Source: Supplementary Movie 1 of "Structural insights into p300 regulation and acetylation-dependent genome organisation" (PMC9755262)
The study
The authors express tagged BRD4-NUT variants and p300 in Cos7 cells and ask which parts of each protein matter for how they distribute in the nucleus. BRD4 contains two bromodomains (BD1, BD2), which bind acetylated lysines; NUT contains an acidic activation domain (AD), which binds p300.

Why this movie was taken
It follows a minimal construct, BD1-BD2-AD, in which the two BRD4 bromodomains are fused to the AD and most of the rest of BRD4-NUT is removed. Live fluorescence time-lapse with three panels of the same field: left, GFP-BD1-BD2-AD (grey); middle, RFP-p300 (grey); right, merge (GFP green, RFP red, overlap yellow). No drug treatment is mentioned for this movie. The printed clock runs from 0 to 367 s over 300 frames, about 1.2 s per frame. No scale bar is given. The cell type is taken from the paper's matching transfection experiments; the movie legend does not state it.

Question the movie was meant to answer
How are the minimal construct and p300 distributed in the nucleus relative to each other, and does this change over time?

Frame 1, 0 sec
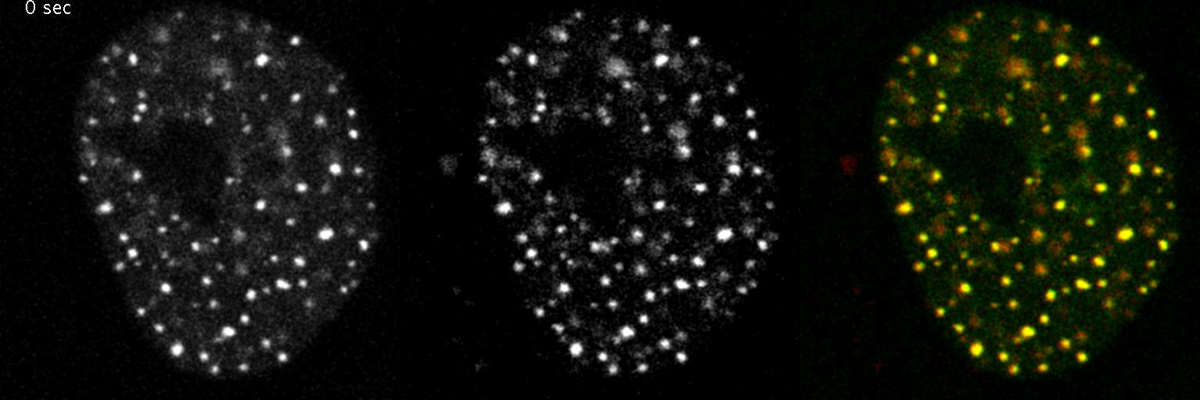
This nucleus carries a minimal acetylation loop. p300 is a lysine acetyltransferase that marks histones and other proteins, including itself; BRD4's two bromodomains bind acetylated lysines; and NUT's AD binds p300 and, from other work, stimulates its activity. Joining BD1-BD2 to the AD could therefore hold a p300 molecule beside the acetylated sites it makes, recruiting more of both partners. The movie probes whether these parts suffice to gather p300 into shared nuclear foci, and whether those foci change over minutes.

At time zero the two proteins are already concentrated together: roughly a hundred compact foci are scattered through the nucleoplasm, and nearly every bright GFP-BD1-BD2-AD focus coincides with an RFP-p300 focus. The construct also keeps a dilute nucleoplasmic pool, whereas p300 shows little signal between foci, so more of it appears to be assembled. Both are depleted from a large central region, probably the nucleolus. A second population is broader and fuzzier, relatively rich in p300 and poor in construct; these may be looser p300 assemblies, although out-of-focus foci could contribute. Many separate small foci would fit seeding at many acetylated chromatin sites, but one frame cannot show whether they are chromatin-bound, liquid-like or fusing.

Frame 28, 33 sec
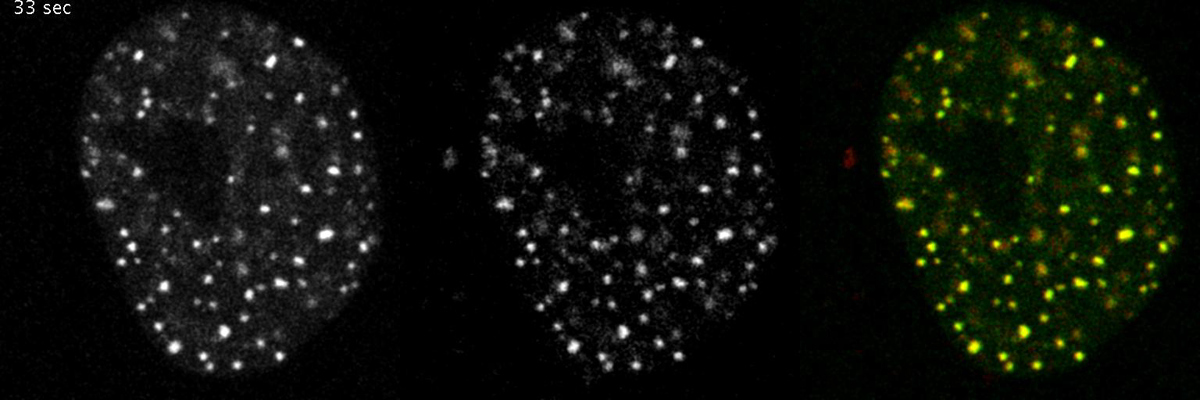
The shared foci behave as a stable, position-restrained population over this half minute: most can be matched one to one, keep nearly the same neighbours, and still contain both GFP-BD1-BD2-AD and p300. Much of their displacement is shared: the whole set turns by about 1.4 degrees, as if the nucleus or its chromatin rotated and carried the foci with it. What remains is local jiggling by about a third of a focus width, which fits tethering to chromatin, probably through bromodomains on acetylated histones, although crowded chromatin could also cage untethered droplets.

Closeness alone does not make them coalesce. A row of three foci beside the putative nucleolus stays resolved, and a compact focus persists next to a diffuse p300-rich patch without absorbing it. One large focus near the upper nuclear edge becomes more elongated, which could reflect deformation, rotation or two closely apposed foci; it does not establish fusion.

RFP-p300 dims gradually across compact and diffuse assemblies alike, while the construct's foci stay bright. With no matching dispersal of the construct, photobleaching is likelier than p300 release, so the merge's shift toward construct is not evidence of changing composition.

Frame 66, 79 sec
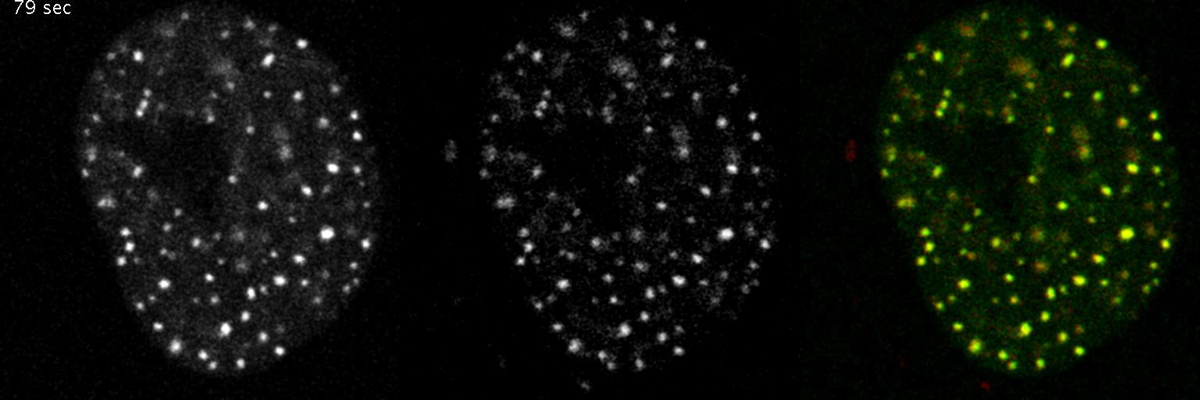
The foci keep their identity and partners for another 46 seconds: most bright GFP-BD1-BD2-AD foci still match an RFP-p300 focus among the same neighbours. Their shared turn continues by about another degree until about 50 to 60 seconds and then partly reverses, so the nucleus or its chromatin seems to rock and take the foci along. Persistent assemblies need not be static inside, since molecules could exchange without moving a focus.

The trio beside the putative nucleolus rearranges slightly but stays resolved, and the compact focus still abuts its diffuse p300-rich patch. This further favours chromatin tethering or caging over free droplet coalescence. The elongated focus near the upper edge looks rounder around 56 seconds, then elongated again, so its shape fluctuates rather than showing fusion and relaxation. The large focus toward the opposite side from the nucleolus becomes more compact, perhaps by rotation or reshaping.

A focus at the nuclear margin near the nucleolus becomes dimmer and fuzzier for both proteins; it may be loosening, but drift out of focus is equally plausible. Elsewhere p300 keeps dimming without a visible rise between foci, still consistent with bleaching.

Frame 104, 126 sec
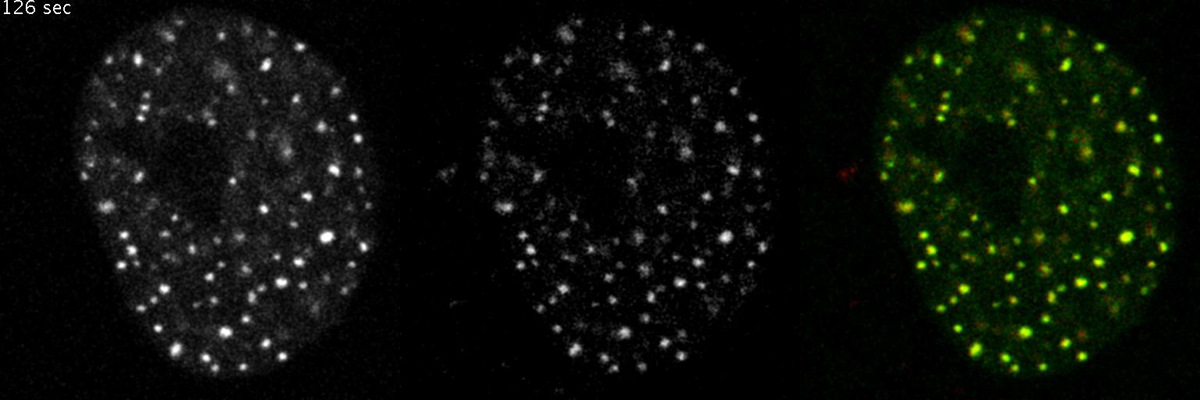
The foci still behave as separate, locally held assemblies, even when they meet. In the half of the nucleus away from the nucleolus, a small GFP-BD1-BD2-AD focus closes in on a brighter neighbour, their centres going from about three focus widths apart to under two, until their edges touch at about 95 seconds; it then draws back slightly, and both are resolved at 126 seconds. Two of the trio beside the nucleolus do the same, closest at about 109 seconds and apart again by 126. Liquid droplets that touch would often merge. These pairs may be held apart by separate chromatin attachments or slow-relaxing material, or may lie at different depths.

The marginal focus that had looked dim and fuzzy is brighter again for both proteins, so movement through the focal plane now explains its earlier change better than loosening. Another focus dims by 126 seconds after fluctuating, which I would not read as disassembly.

Construct and p300 remain together at most bright foci, with no visible redistribution. This shows that shared foci persist in the presence of the minimal construct, not that the construct is what maintains them: in HeLa cells expressed p300 alone forms nuclear condensates in a minority of cells [PMC8322156].

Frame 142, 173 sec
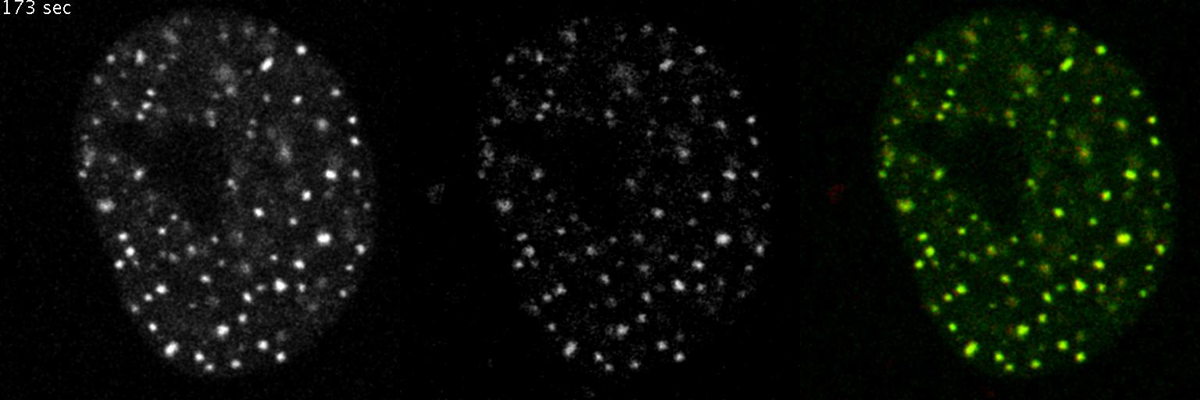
The shared foci neither merge nor visibly coarsen over these 47 seconds, so the bromodomain-AD construct and p300 keep the same set of sites. The small focus that touched its brighter neighbour earlier stays beside it, and though their edges nearly meet again at about 150 seconds, both are distinguishable at 173 seconds. The trio by the nucleolus also persists.

Most small foci survive next to large ones, with no clear gain by the large ones. In freely exchanging liquid droplets, molecules can move through the shared soluble pool from small to large; here that transfer is absent or too slow to see. Anchoring at separate acetylated chromatin sites would probably limit it, although three minutes may simply be too short.

The focus near the upper edge, compact for much of the interval, elongates again by 166 seconds, further evidence of reversible reshaping or rotation. A faint focus below the nucleolus blurs and partly sharpens again, as expected from focal drift. p300 remains in the bright foci despite continued dimming.

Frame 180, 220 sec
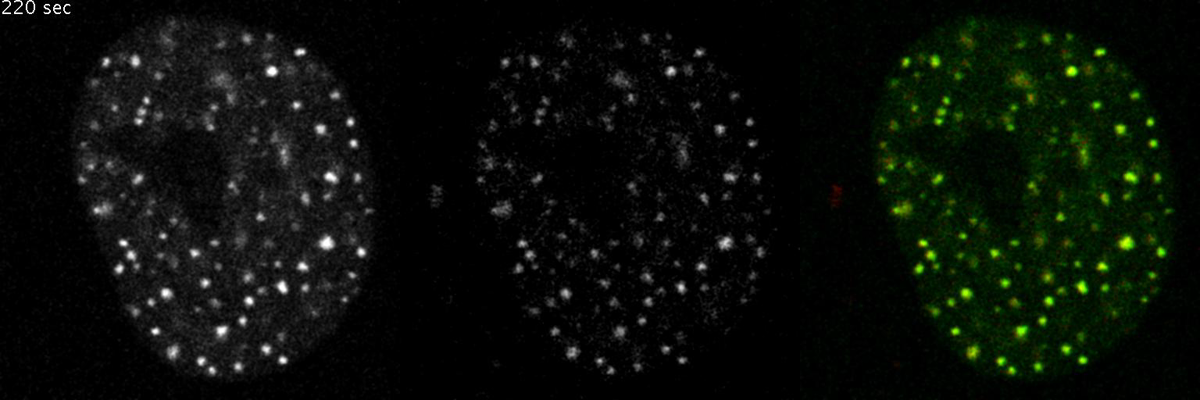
The bromodomain-AD construct and p300 still hold the same shared sites, with no clear fusion or coarsening over these 47 seconds, while the nucleus shifts as a whole by about half a focus width and takes them along. The trio beside the nucleolus remains three, though two of its members are close at 220 seconds. The focus near the upper edge is compact again by about 189 seconds and stays largely so, another reversal of its elongation.

Individual foci change in opposite directions. One between the nucleolus and the opposite nuclear edge sharpens and brightens, while another below the nucleolus fades for both proteins. The marginal focus blurs again, and the compact focus beside one diffuse p300-rich patch loses its sharp peak for both proteins from about 177 seconds. Uniform focal drift would not readily explain such mixed changes; local chromatin motion in depth or slight nuclear tilt probably would, although real gain or loss of protein cannot be excluded in a single plane.

The diffuse patches stay diffuse. The larger one still carries about a third more p300 per construct than dim compact foci, which blur alone would not produce. That favours a distinct, looser assembly over compact foci passing out of focus. Bright foci retain p300.

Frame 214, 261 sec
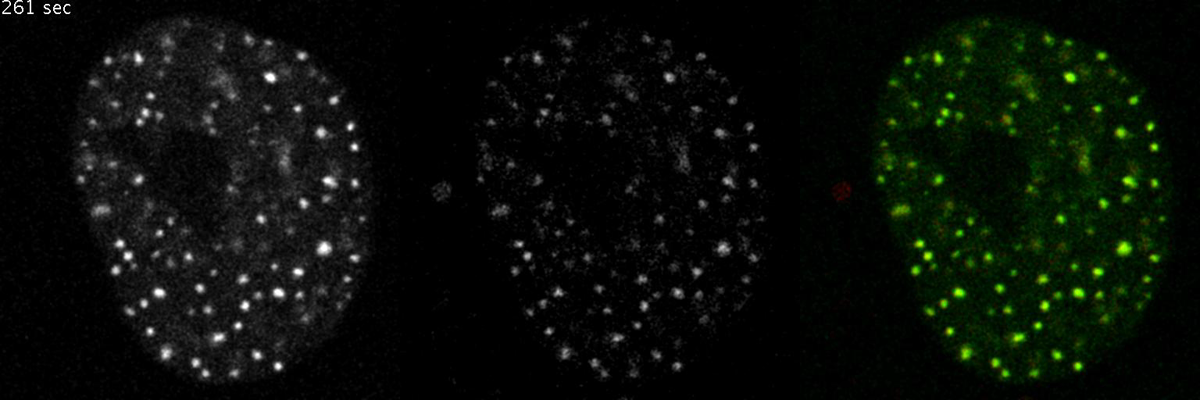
The shared foci now move partly as a set: from 220 to 261 s they turn together by about 1.6 degrees, so those on the side away from the nucleolus shift one way, those at the nuclear pole shift sideways, and most keep the same neighbours, on top of a small shift of the whole nucleus. That pattern fits rotation of the nucleus, or of the chromatin within it, carrying the foci along. It supports their being held in the chromatin framework, although caged droplets would be carried too.

Local motion is superimposed. In the trio beside the nucleolus, two foci are closest until about 231 s and then draw apart again, while the third steps away by about two thirds of a focus width and stays there. Their close approach has again ended without coalescence. Toward the lower pole, one GFP-BD1-BD2-AD focus becomes drawn out by about 254 s and stays so, while a nearby one elongates from about 227 s and is rounder by 261 s. Reshaping or turning explains these as well as fusion would. The compact focus beside the diffuse patch is smeared by 261 s. Small foci flanking a bright one persist, and p300, though dimmer, still marks the bright foci.

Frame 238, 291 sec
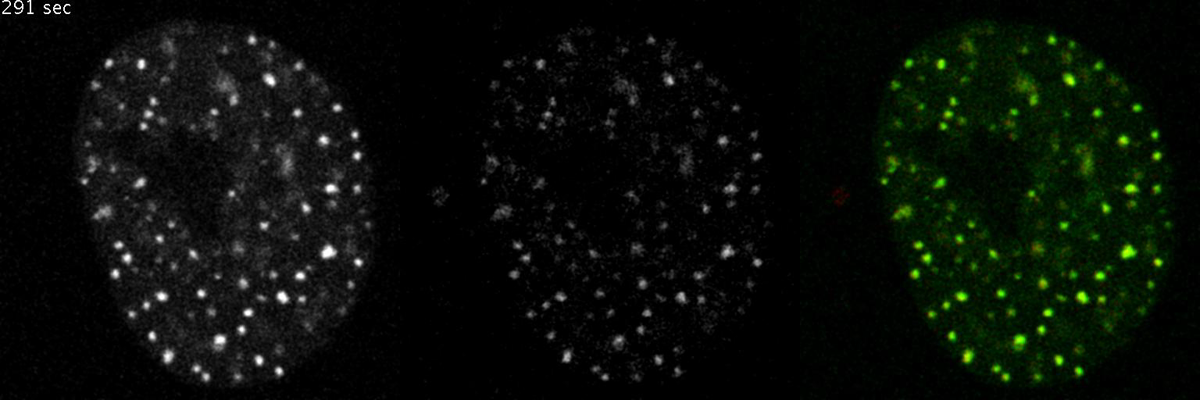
The construct and p300 keep their shared sites while the nucleus shifts as a whole by about two thirds of a focus width; foci at both poles and both flanks move in nearly the same direction, with almost no turning. The trio beside the nucleolus travels with it as three resolved foci, its gaps more even at 291 s than at 261 s.

The focus near the upper edge is compact at 261 s and becomes elongated by about 271 s, along an axis turned by roughly 65 degrees from its earlier one, and stays fairly elongated. That favours turning of an elongated assembly or tight doublet, sometimes seen end-on, over a liquid drop still relaxing.

The drawn-out focus toward the lower pole is rounder by about 271 s and remains a single large focus in both channels. This is the best candidate so far for relaxation after fusion, but turning of an elongated assembly would look the same.

A p300-rich body outside the nucleus, lacking construct, keeps about the same brightness here, so it neither supports nor weakens bleaching as the cause of the nuclear dimming. The diffuse patches persist.

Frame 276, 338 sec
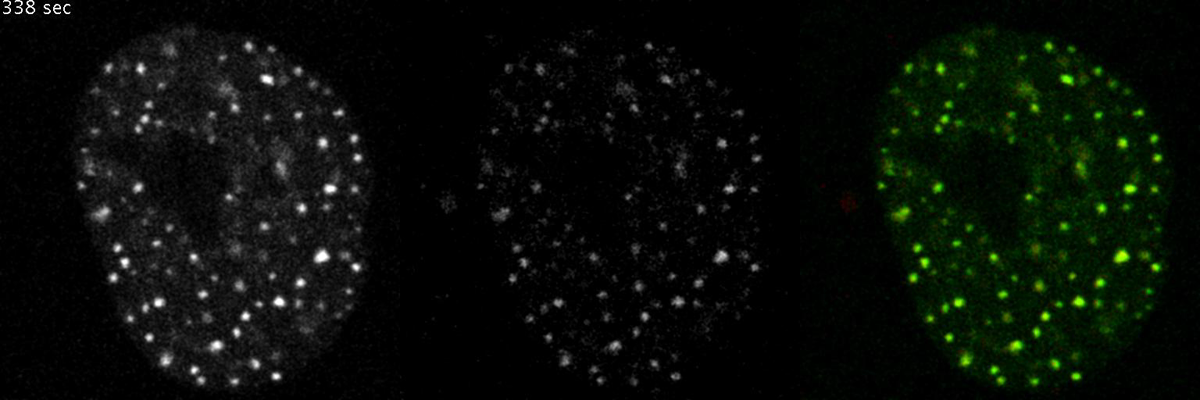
The construct and p300 still share the same set of foci, and the lower-pole candidate for fusion now looks weaker. That focus, rounder at about 271 s, becomes mildly drawn out again at about 298 s and fluctuates without settling into a round shape. A merged liquid drop should round up and stay round, so a turning or flexing assembly, or a tight doublet, fits better. The focus near the upper edge is at its most elongated at about 309 s, nearly twice as long as wide, while its axis turns slowly. The trio beside the nucleolus keeps its spacing, one gap wider than the other.

The compact focus beside the diffuse p300-rich patch sharpens again around 309 s, in the position it held before it blurred, so it had probably left the focal plane rather than dissolved. The patches themselves persist without condensing.

The foci are also carried as a set, again by about two thirds of a focus width and with almost no rotation. The p300-rich body outside the nucleus does not follow: it moves toward the nucleus while the nearest foci shift slightly toward it. Stage drift alone cannot explain this, so the nucleus and the body move independently.

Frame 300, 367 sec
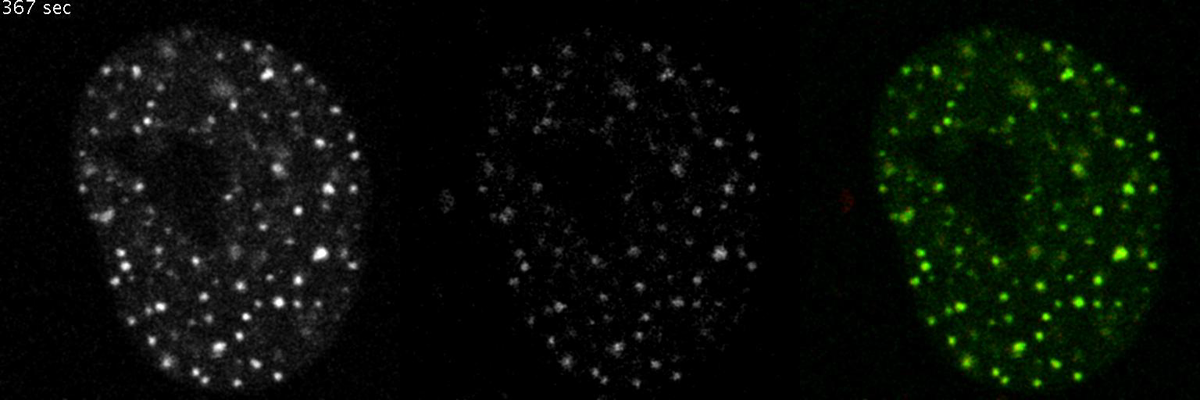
The construct and p300 end the movie holding the same shared sites they began with, carried together by a small turn of the nucleus or its chromatin, about 0.9 degrees. Foci at the upper pole shift toward the nucleolar side, those on that flank move down, those at the lower pole move the other way and those on the far margin edge up, mostly keeping their neighbours. Such coherent motion fits embedding in the chromatin framework, by tethering or caging.

The upper-edge focus stays elongated while its axis swings, again resembling a turning assembly. The trio remains three resolved foci. Beside the diffuse patch between the nucleolus and the far margin, a compact construct-rich focus stands out clearly at 367 s. A compact focus held this place at the start and blurred midway, so its return to the focal plane explains this better than new condensation of the patch.

Over six minutes, the bromodomains plus AD accompany stable p300 co-assembly without clear fusion. Testing whether acetylation or AD binding is required needs mutants or inhibitors; internal exchange needs photobleaching recovery.

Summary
This nucleus co-assembles a minimal acetyl-lysine reader and an acetyltransferase. From other work, NUT's AD region binds and stimulates p300 [PMC9870903], while BRD4 bromodomains bind acetylated lysines; linking them could hold p300 beside the marks it makes. The movie shows the assemblies, not acetylation or binding.

At 0 s, GFP-BD1-BD2-AD and RFP-p300 already share about a hundred compact foci outside a probable nucleolus, so assembly itself is not seen. Over 367 s nearly all bright foci can be followed, and about 90% of nearest-neighbour relations are kept. The foci jiggle, turn and deform without clear fusion or coarsening: their number stays near 110 and large foci do not gain at the expense of small ones. Two foci touch at about 95 s but are distinct by 126 s, and two of a trio beside the nucleolus approach at about 109 and 231 s and part each time. Much of the motion is shared: the set rocks by one to three degrees and, mostly after 180 s, shifts by more than two focus widths. That fits embedding in chromatin, by tethering or caging. In compact foci p300 falls to about a third while the construct stays near its starting level, and p300 between foci falls too, so bleaching is the likeliest cause. The companion movie of full-length BRD4-NUT shows a similar loss of p300 signal from foci that keep their construct.

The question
The movie answers this partly. Distribution is clear: at every checked time nearly every construct focus overlaps a p300 focus, and both proteins leave the probable nucleolus largely empty. The construct also has a visible dilute pool, and some diffuse patches are relatively p300-rich, so overlap is not complete. The frames at 79, 220, 291 and 367 s show this arrangement persisting, with local and whole-nucleus movement but no clear redistribution. Bleaching prevents a firm conclusion about changing p300 content, and the greener merge is not evidence of p300 loss. One nucleus without a p300-only or mutant control cannot show that the construct causes the foci or which domains are required; expressed p300 can form nuclear condensates alone [PMC8322156]. With nearly all of BRD4 present, a p300-binding fragment of NUT is necessary and sufficient for condensates [PMC10366142].

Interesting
First, the foci resist coalescence despite repeated close approach. Anchoring to separate chromatin sites, or a slow-relaxing interior, could explain this; telomere condensates, for example, are kept apart by tethering but merge when pulled together [PMC8988007]. Lasting foci need not be static inside: BRD4-NUT puncta exchange molecules over tens of seconds in other cells [PMC9870903]. I am fairly confident of the persistence, but not of the cause, since touching foci may differ in depth. Fast three-dimensional imaging with labelled chromatin, photobleaching recovery and bromodomain inhibition would help separate these.

Second, diffuse p300-rich patches persist beside compact foci. They could be looser assemblies on different chromatin, or p300's own condensates. The larger one keeps more p300 per construct than dim compact foci while both dim at similar rates, so blurred ordinary foci are an unlikely explanation. The compact focus beside one patch blurs from about 177 s and sharpens again from about 309 s, so its clear appearance at 367 s is not condensation of the patch. I am moderately confident that the patches are a distinct class. Z-stacks with acetyl-histone staining and longer imaging would test this.

Third, a p300-positive body without visible construct lies outside the nucleus. It moves independently of the nucleus, and its brightness rises and falls, probably as it passes through the focal plane, so it is a poor guide to bleaching. It could be a cytoplasmic aggregate or a lysosome holding RFP, so its identity is uncertain. Lysosome staining and endogenous p300 immunostaining would test this.

